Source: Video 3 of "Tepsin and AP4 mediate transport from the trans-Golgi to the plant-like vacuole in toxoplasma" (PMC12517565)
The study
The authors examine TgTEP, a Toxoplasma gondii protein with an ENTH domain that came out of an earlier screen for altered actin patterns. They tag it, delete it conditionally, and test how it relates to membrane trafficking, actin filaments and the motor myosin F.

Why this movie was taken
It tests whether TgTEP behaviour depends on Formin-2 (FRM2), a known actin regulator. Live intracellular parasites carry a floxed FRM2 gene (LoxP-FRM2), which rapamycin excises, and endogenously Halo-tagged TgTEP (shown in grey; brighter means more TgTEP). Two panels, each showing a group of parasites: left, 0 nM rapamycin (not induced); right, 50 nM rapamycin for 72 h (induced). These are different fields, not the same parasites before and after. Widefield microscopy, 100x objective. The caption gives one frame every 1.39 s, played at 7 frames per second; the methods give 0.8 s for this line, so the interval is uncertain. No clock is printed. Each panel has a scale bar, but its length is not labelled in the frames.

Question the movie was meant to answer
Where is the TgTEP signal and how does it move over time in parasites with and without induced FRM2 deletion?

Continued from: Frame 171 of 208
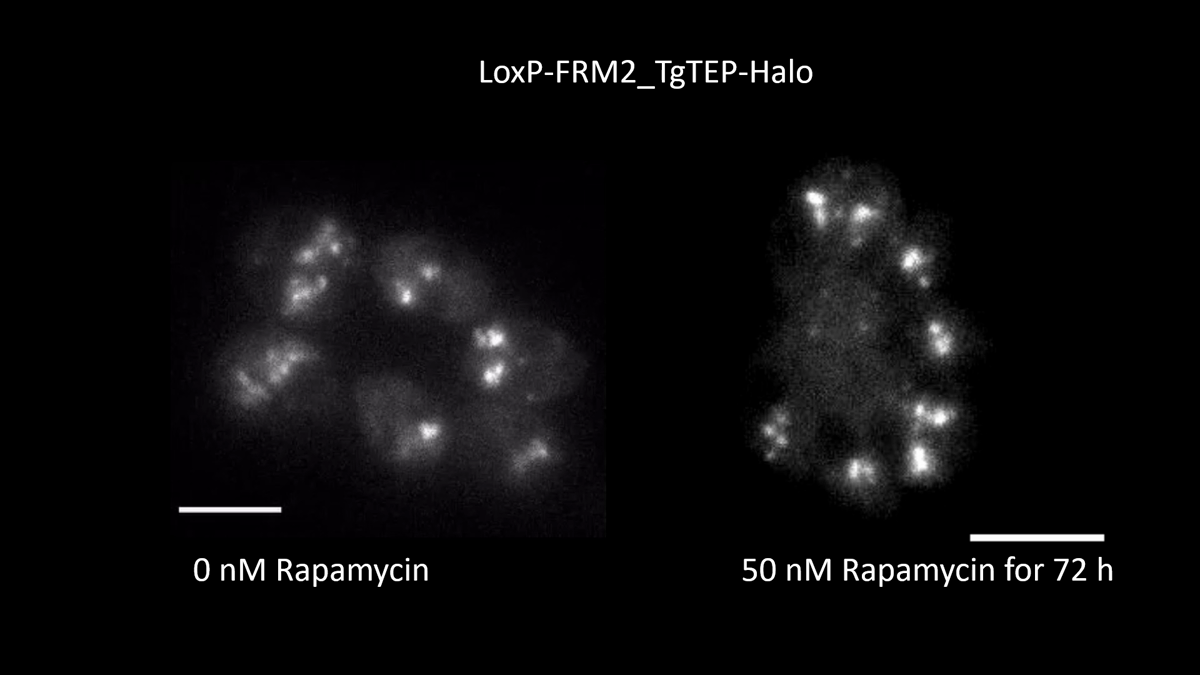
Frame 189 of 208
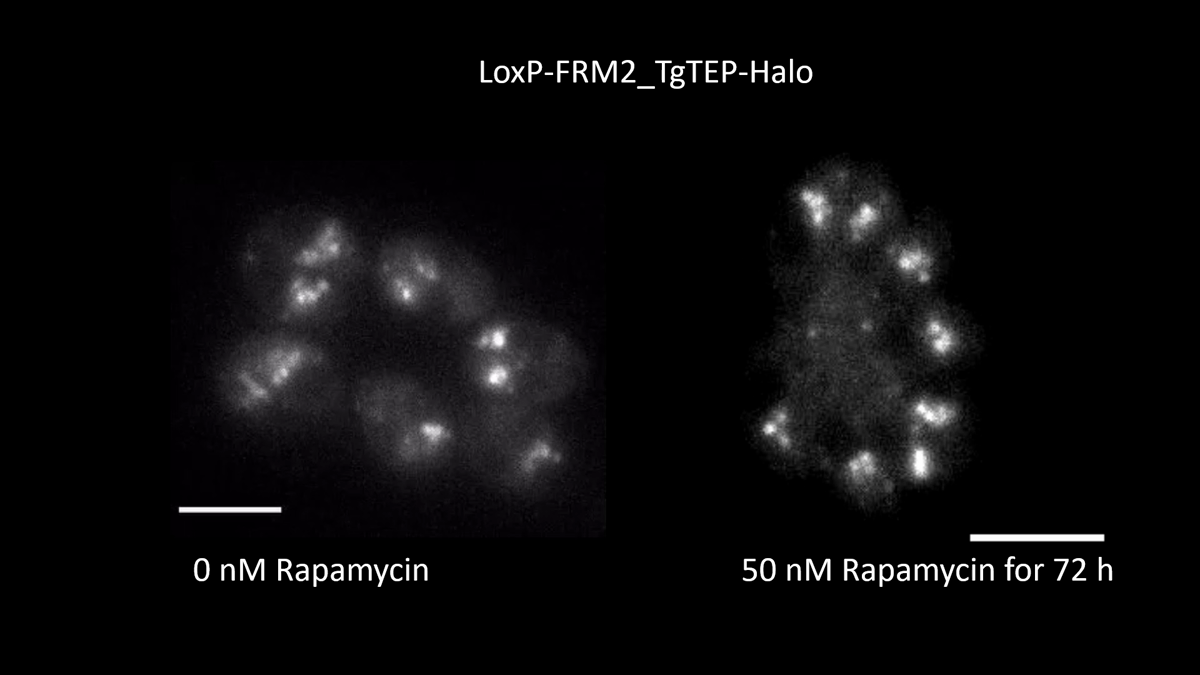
TgTEP membranes in the induced group regather from their most dispersed state, so the earlier beading at the lower left was probably reversible loosening rather than break-up. Over three imaging steps, roughly 2.4 to 4.2 s, that string draws in by frame 183 to three foci, and by frame 189 a bright focus carries two short arms. This fits a branched tubular membrane or vesicles held at a common site. The bottom cluster compacts, then reopens into several lobes by frame 189. The upper-right flank body broadens while its side bead stays close, again pointing to tethering. Both inner specks hold their places over this interval.

Without rapamycin, the speck on the rightmost parasite's lower border continues back toward the lower cluster and reaches its edge by frame 183; at frame 189 it can barely be told from the cluster's rim. It has thus retraced most of its outward path on nearly the same line, which fits a carrier moving both ways on a track or confined beside the cell edge. The upper middle parasite's upper focus opens into several smaller foci, and the lower-right parasite's bar gains a small end focus. Local remodelling remains shared by both conditions.

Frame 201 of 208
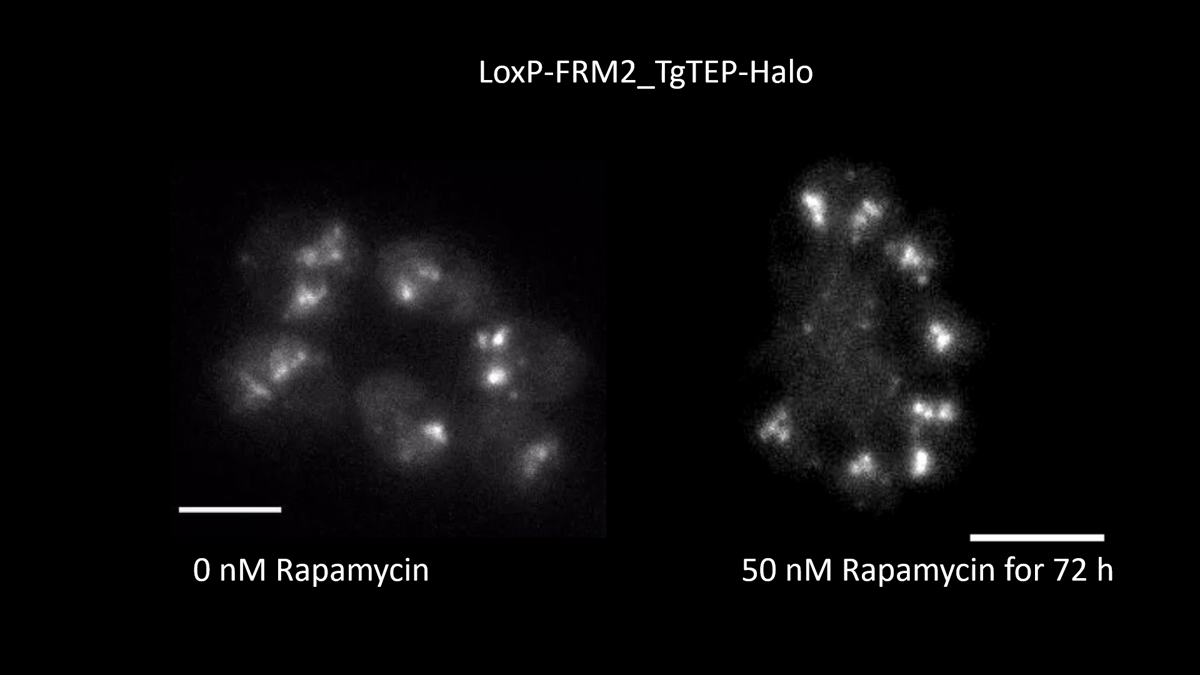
TgTEP membranes continue to open and regather at fixed stations in both groups over two imaging steps, roughly 1.6 to 2.8 s. After induction, the lower-left focus loses its dominance by frame 195 as its arms spread, leaving a lobed patch, while the bar above the lower-right focus resolves into a row of beads. A faint TgTEP-positive link still joins these two lower-right compartments, fitting a thin tubule or unresolved vesicles. The upper-right flank cluster's side bead remains close, again suggesting tethering.

Deeper in the induced group, the left inner speck stays put, while the right one dims and other faint specks appear above and below it. They could be small carriers or membranes entering focus; none makes a traceable run.

Without rapamycin, the rightmost parasite's upper body separates into two clear foci. The border speck is clear again just off the lower cluster and stays there, so it has returned close to where it emerged, and whether it will rejoin is not shown. Motion within clusters probably does not require FRM2, if excision worked. Only one outward-and-back movement has been traced without rapamycin, too few to compare long-range transport between conditions.

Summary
TgTEP, an ENTH-domain protein, marks a few bright membrane compartments per *Toxoplasma* tachyzoite over a faint, diffuse pool. These are probably Golgi or post-Golgi membranes: earlier work placed the parasite's only ENTH-domain protein at the trans-Golgi network with the adaptor AP1 (PMC5415223). FRM2 sits beside the Golgi and supports apicoplast inheritance (PMC6372287), so the movie asks whether TgTEP membranes need its actin.

The 208 frames hold 34 acquired images, each repeated about six times, and the last frame returns to the first. They span about 26 to 46 s if no acquisitions were dropped. The compartments stayed near their starting places in both groups while their parts rearranged within seconds. After rapamycin, the lower-left cluster condensed by frame 32 (4–7 s), opened by 44 (6–10 s), and extended a beaded arm and then a separate speck at frames 82–94 (10–21 s). It broke into a string by 159 (21–36 s), then partly regathered by 189 (25–43 s). Without rapamycin, the rightmost parasite's clusters likewise bridged, split and compacted, and one released a speck that ran out along the cell edge and back (frames 123–201). A flexible, tethered tubulovesicular membrane that occasionally sheds carriers fits this best.

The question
In both conditions, TgTEP lies in bright clusters with a faint diffuse pool and occasional dim specks. Clusters keep their stations while reshaping locally (frames 1, 50, 98, 171 and 201). After induction they lie mostly around the group's periphery. Without rapamycin, one speck moved nearly straight for about a third of the scale bar in 2.4–4.2 s, then returned. After induction, the clearest longer movement was an inner speck shifting by about a fifth of the scale bar and partly back.

The movie answers the question partly. Punctate recruitment and local remodelling persist after rapamycin, so they probably do not need FRM2. In other work, depolymerising F-actin fragmented the Rab6 post-Golgi compartment and left it static (PMC7880465); the induced clusters here are not static. The movie cannot show whether speed, number or long-range transport differ, because runs are too few, each condition has one field, no organelle is marked and excision is not verified in these cells.

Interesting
1. Several uninduced outlines hold two separate clusters (rightmost and upper middle parasites, frames 1–201). This could be a Golgi duplicated before daughter formation, or two overlapping parasites. Confidence is low to moderate. Image TgTEP with a Golgi marker and IMC1 to stage division.

2. Two lower-right clusters after induction are intermittently joined by faint TgTEP-positive signal (frames 50, 98, 201). It could be a tubule within one parasite or a row of unresolved vesicles. The signal is fairly clear, its nature uncertain. Super-resolution imaging, or bleaching one cluster and watching for exchange, would test continuity.

3. Specks behave differently in the two fields: one uninduced speck runs out and back on a line (frames 123–201), while the induced inner specks mostly linger (frames 98, 171, 201). This could reflect lost FRM2 tracks, or chance and location. Confidence is low. Specks also occur near the basal centre in the paper's untreated movie, so their presence there alone is not a sign of FRM2 loss. Fast volumetric tracking with actin and residual-body markers, in verified knockouts and matched controls, would decide.

